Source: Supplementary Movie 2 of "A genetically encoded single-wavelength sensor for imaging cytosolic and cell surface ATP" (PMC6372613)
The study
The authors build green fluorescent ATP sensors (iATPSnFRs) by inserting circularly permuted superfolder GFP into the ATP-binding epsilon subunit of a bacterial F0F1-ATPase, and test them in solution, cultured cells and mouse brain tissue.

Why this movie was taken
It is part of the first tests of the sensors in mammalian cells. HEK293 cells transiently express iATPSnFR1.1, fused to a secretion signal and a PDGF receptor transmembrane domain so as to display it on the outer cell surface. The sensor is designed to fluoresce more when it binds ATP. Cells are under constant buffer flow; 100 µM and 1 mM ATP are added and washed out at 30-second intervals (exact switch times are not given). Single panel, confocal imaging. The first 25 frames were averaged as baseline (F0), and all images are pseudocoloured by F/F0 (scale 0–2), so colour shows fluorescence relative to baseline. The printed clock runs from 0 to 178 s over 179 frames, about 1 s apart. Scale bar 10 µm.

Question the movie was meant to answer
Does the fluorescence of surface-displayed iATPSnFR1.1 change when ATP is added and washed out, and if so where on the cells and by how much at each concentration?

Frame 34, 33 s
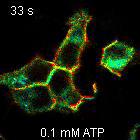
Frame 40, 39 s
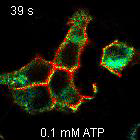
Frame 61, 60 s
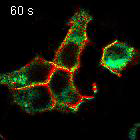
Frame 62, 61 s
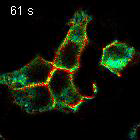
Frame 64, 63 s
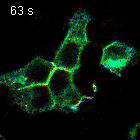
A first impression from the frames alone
The most enclosed contact is last to load and last to unload ATP. In the frames, exposed rims are mostly raised at 33 s while the slanted contact is still largely near baseline along its lower part. It catches up over the next seconds, and on washout it still holds a raised signal at 63 s after the rims have cleared. It ends at cell junctions and has no end opening directly to the bath, so the order matches distance from open fluid. Small-molecule diffusion over one cell width should take well under a second (established). A lag of 1-2 s therefore suggests (inference) a narrow cleft, rebinding to dense sensor, or local ATP breakdown. A sensor displayed this densely may slow the signal it is meant to report.

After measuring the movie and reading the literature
ATP signal starts late in some cell contacts
When 0.1 mM ATP is washed over sensor-coated cells, the sensor in one enclosed cell-cell contact responds almost two seconds after the sensor on open membrane, but it does not clear clearly later on washout, and the cause has not been tested.

The tests that would establish a cause (an inert dye alongside ATP, varied sensor expression, an enzyme inhibitor) cannot be run on these movies. One test that could be run, delay on washout, came out against simple binding.

The first reader thought the most enclosed cell contact was last to fill with ATP and last to empty. The filling half holds. When 0.1 mM ATP arrives, open membrane reaches half response at 31.7-32.5 s, and the slanted contact at 33.7 s. At 32 s it has barely moved while rims have made a quarter to four fifths of their step. No non-contact patch in two draws, of 132 and 204, is as late. Timing climbs from the open end of the long contact to the slanted one and falls towards the other open end. Drift, repeated frames, scan order, clipping and colour averaging do not explain it. An equally bright fold on open membrane responds early.

The claim must stay narrow. Four of six contact segments load later than 95% of ordinary patches, and three, all on one continuous line, beyond every patch. Two do not, one of them a dim contact. This is one cluster and one ATP addition.

The emptying half is weak: one of six segments exceeds the 95th percentile on 0.1 mM washout, and it is not the slanted contact. At 1 mM the loading delay is a few tenths of a second by brightness and absent by colour. The brightness delay is as large at an open end, so it does not track enclosure.

The other sensor's movie gives weak support: at 1 mM three of seven contact segments load late by colour, none by brightness; two empty late; none of six empties late after 0.1 mM.

The likeliest reading is slow access of ATP to a narrow gap, perhaps with binding to sensor on both walls. A simple model reproduces the 0.1 mM loading delay and its loss at 1 mM, but needs a very dense sensor coat and predicts a washout delay far larger than seen. Adding ATP breakdown does not repair this. Mechanism is therefore inferred, not shown.

The paper gives time constants averaged over cells and, in the passages and figures examined, does not separate contacts from rims. The nearest paper opened shows a glutamate sensor slowing its own ligand in brain tissue. What is left as new is a visible loading delay in one cultured-cell contact line.

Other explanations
1. Display clipping or unequal amplitude. For: it delays washout of strong responders. Against, for loading: shift ≤0.55 s, unclipped pixels agree. 3% as cause of the loading delay.

2. Bath front, flow shadow or unstirred layer. For: loading time falls left to right (rho -0.41) and the isolated right cell is first. Against: the far-left rim (31.99) and the outer end of the same contact lead the slant. About 12%.

3. ATP breakdown in the cleft. It was proposed to explain slow entry with fast exit. Tested in the model: adding it left the washout delay at 1.3-1.5 s where loading was 1.3-1.4 s, so it does not explain the asymmetry. The 0.1:1 mM brightness ratio is 0.41-0.55 in contacts against a rim median 0.51 and 5th percentile 0.33, so no outlier; hue plateau is not lower (partly clipped). About 5% as main cause.

4. Density- or contact-dependent sensor kinetics (dimers or trans pairing; the paper raises monomer/dimer states for purified 1.0). For: delay on loading more than unloading, and stronger at low ATP. Against: an equally bright open fold has no delay. Pairing across a contact is untested. About 10%.

5. Scan timing, drift, compression: no support (same-row rims, drift ≤0.05 px, size of delay).

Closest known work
Nearest paper opened: PMC7255799 (eLife 2020, passages read). Surface iGluSnFR buffers glutamate and slows its uptake, depending on expression. Same: a membrane sensor slowing its own ligand in narrow extracellular space. Differs: glutamate in brain tissue, synaptic release, milliseconds; shown by simulation and transporter currents. Left as new: only a directly visible loading delay of a bath-applied ligand in one cultured-cell contact line, with mechanism untested.

Abstracts only, not opened: PMC12473246, PMC5679667, PMC7877454: extracellular ATP sensors, no contact delay mentioned. PMC6985899 and PMC3876110: solutes in restricted clefts. PMC8795241: dye entering spheroid intercellular space over minutes. PMC11126915: iATPSnFR2, intracellular.

No search hit reported this delay for a displayed ATP sensor; the search covers titles and abstracts only.

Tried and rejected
- Slanted contact last to unload at 0.1 mM: not supported by half-time.
- All contacts delayed: rejected; 2 of 6 segments load on time in Movie 2, 4 of 7 in Movie 1.
- Delay ranks by enclosure at 1 mM by brightness: rejected, an open end is as late.
- Simple buffered diffusion: fits loading, fails on 0.1 mM washout.
- Adding ATP breakdown to rescue the asymmetry: does not. Lower plateau ratio in contacts: inside the rim range.
- Clipping, colour averaging, drift, repeated frames, scan order, brightness alone: rejected for loading. Brightness correlation is only rho 0.18.
- Left-right bath front: present, but does not account for the slanted contact.
- The percentages printed beside each contact in a check count unmeasurable patches as not earlier, so they were not used; the listed percentiles were.

